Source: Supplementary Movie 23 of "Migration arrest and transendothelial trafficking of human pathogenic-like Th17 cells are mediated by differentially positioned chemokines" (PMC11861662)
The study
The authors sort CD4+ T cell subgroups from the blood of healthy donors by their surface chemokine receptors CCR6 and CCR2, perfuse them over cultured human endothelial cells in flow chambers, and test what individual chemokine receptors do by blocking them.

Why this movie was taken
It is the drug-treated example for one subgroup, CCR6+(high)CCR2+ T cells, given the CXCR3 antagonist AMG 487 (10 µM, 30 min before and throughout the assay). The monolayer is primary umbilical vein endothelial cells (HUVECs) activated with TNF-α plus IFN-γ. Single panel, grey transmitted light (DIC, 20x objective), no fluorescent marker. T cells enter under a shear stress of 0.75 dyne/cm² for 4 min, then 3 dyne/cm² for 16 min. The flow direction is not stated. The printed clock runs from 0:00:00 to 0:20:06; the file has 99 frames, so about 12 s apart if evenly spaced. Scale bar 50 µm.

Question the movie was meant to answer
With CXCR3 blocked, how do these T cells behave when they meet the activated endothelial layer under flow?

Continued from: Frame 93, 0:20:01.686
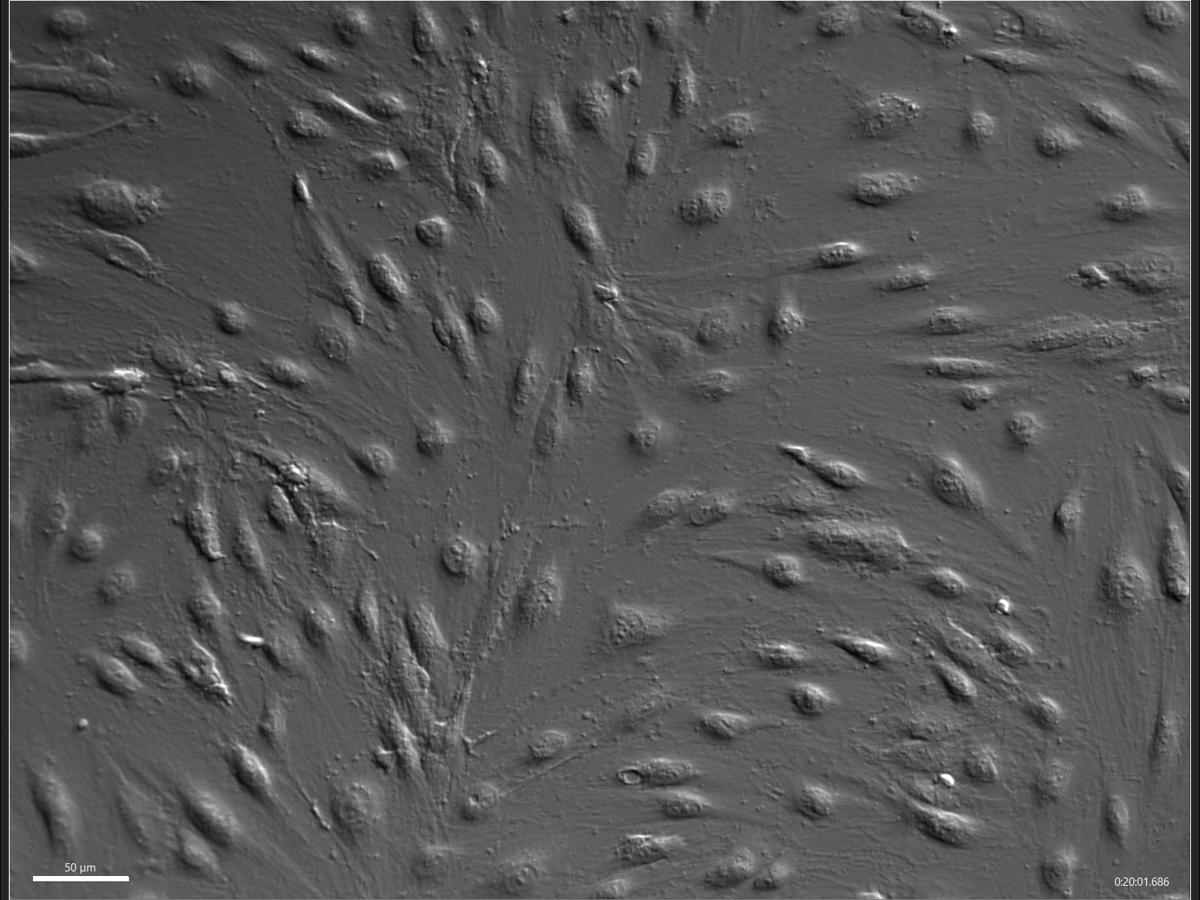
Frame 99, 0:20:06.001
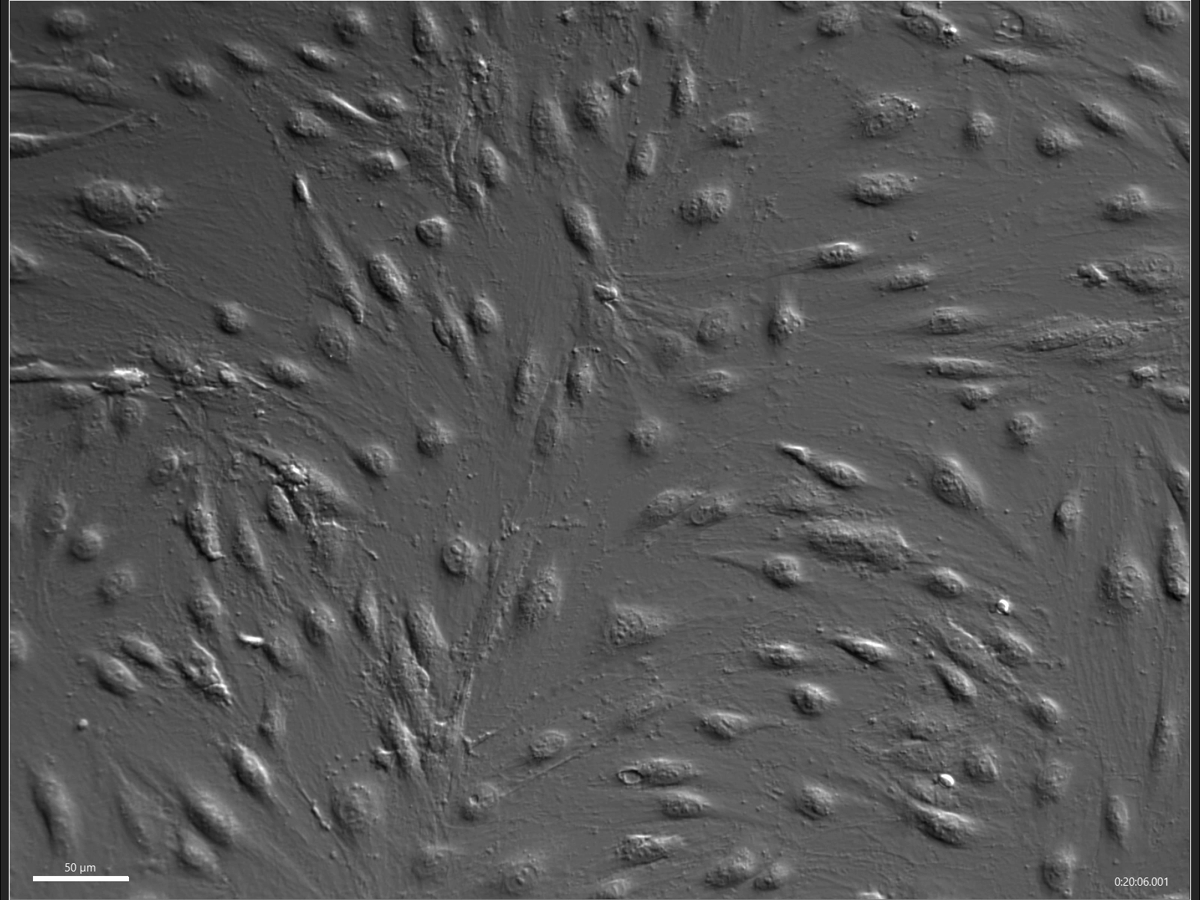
The T cells do not visibly change over these last 4 s: each one I can follow keeps its place and outline on the endothelium, including the pointed wedge beside the right-centre nucleus, the lower-left bar and the round, bright cell at lower right. Even at 10 µm/min a crawling cell would advance only about 0.7 µm, so this stillness does not mean migration has stopped. It does argue against rolling, which typically covers micrometres per second and would show here. Bonds holding these cells against 3 dyne/cm², probably integrin-mediated, are therefore still intact.

The movie thus ends with T cells that, despite the CXCR3 antagonist, arrested, resisted the shear step, polarised and crawled, presumably using CCR6, CCR2 or other signals. Several flattened and recovered their relief, but two, near the upper-left corner and at the large upper-left nucleus, never did, so a few cells have probably crossed. A partial defect in arrest or transmigration is possible, but showing it requires the matched untreated control and counts of cells beneath the endothelium.

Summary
Cytokine-activated endothelium can capture flowing T cells through adhesion molecules. Chemokine signals then activate integrins for arrest, crawling and crossing, and here AMG 487 blocks the CXCR3 input. Nothing is labelled, so the receptors and integrins involved are inferred.

At 0:00 the monolayer carries no identifiable T cells. The first arrests by 0:28, and about twenty attached bodies are present by 3:30. At least five disappear by 3:44, still at low shear, so some captures were transient. Nearly all the rest survive the step to 3 dyne/cm² near 4:00, implying bonds that resist greater drag. Between 4:26 and 6:19 round cells become wedges and crescents, then crawl in differing directions, the fastest at about 10 µm/min, which favours actin-driven movement over drag.

From about 8 min, more cells flatten and lose relief. Some recover it (13:36–15:00, 19:29). Others do not: one dulls between 7:44 and 9:10 and then travels with a large HUVEC nucleus until 20:06, and one near the upper-left corner becomes a pale, flat outline by 17:35 and stays so. Fewer prominent bodies remain at 20:06 than at 6:19, partly through flattening and partly because four cells crawl out of view (9:24–13:22).

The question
The movie answers partly. With the antagonist present, these T cells arrest (0:28–3:30), mostly withstand the shear step (3:58–4:26), polarise (6:19) and crawl for the rest of the assay. CXCR3 signalling is therefore not strictly required for these steps, assuming the block was complete. CCR6, CCR2 or another Gi-coupled receptor probably suffices.

Crossing probably happens in a few cells. In comparable HUVEC assays, phase-dark, reshaped lymphocytes are scored as beneath the monolayer [PMC5502317]; the two cells that never regained bright relief fit this, and the same paper's undrugged movie of this subgroup (Movie 19) shows a bright cell giving way to a similar lasting flat patch. Reversals at 13:36–15:00 show that brief loss of relief is not proof. Whether blockade reduces arrest or crossing needs the matched control and counts across replicates.

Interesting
First, T cells repeatedly flatten and regain height. They may be probing for exit sites and withdrawing, or only spreading on top. I am fairly sure of the cycling but unsure of its meaning; confocal imaging with membrane-labelled T cells and VE-cadherin would show whether protrusions pass the junction.

Second, the lower-right T cell stays round and bright while its neighbours polarise, yet it shifts about 22 µm between 6:19 and 20:06, roughly 1.6 µm/min. An adjacent HUVEC barely moves, so the T cell is probably not carried by the endothelium; it may have weak chemokine signalling or be damaged. I am fairly sure it is one cell; viability dye and calcium imaging would separate these.

Third, many T cells linger against HUVEC nuclei, for instance at 18:18 and 20:06. The nuclear bulge may shelter them from shear or sit near favourable adhesion sites, or cells beneath the endothelium may show up best there. Confidence is low because nuclei are common and conspicuous; comparing dwell times with randomised positions and reversing flow would test it.

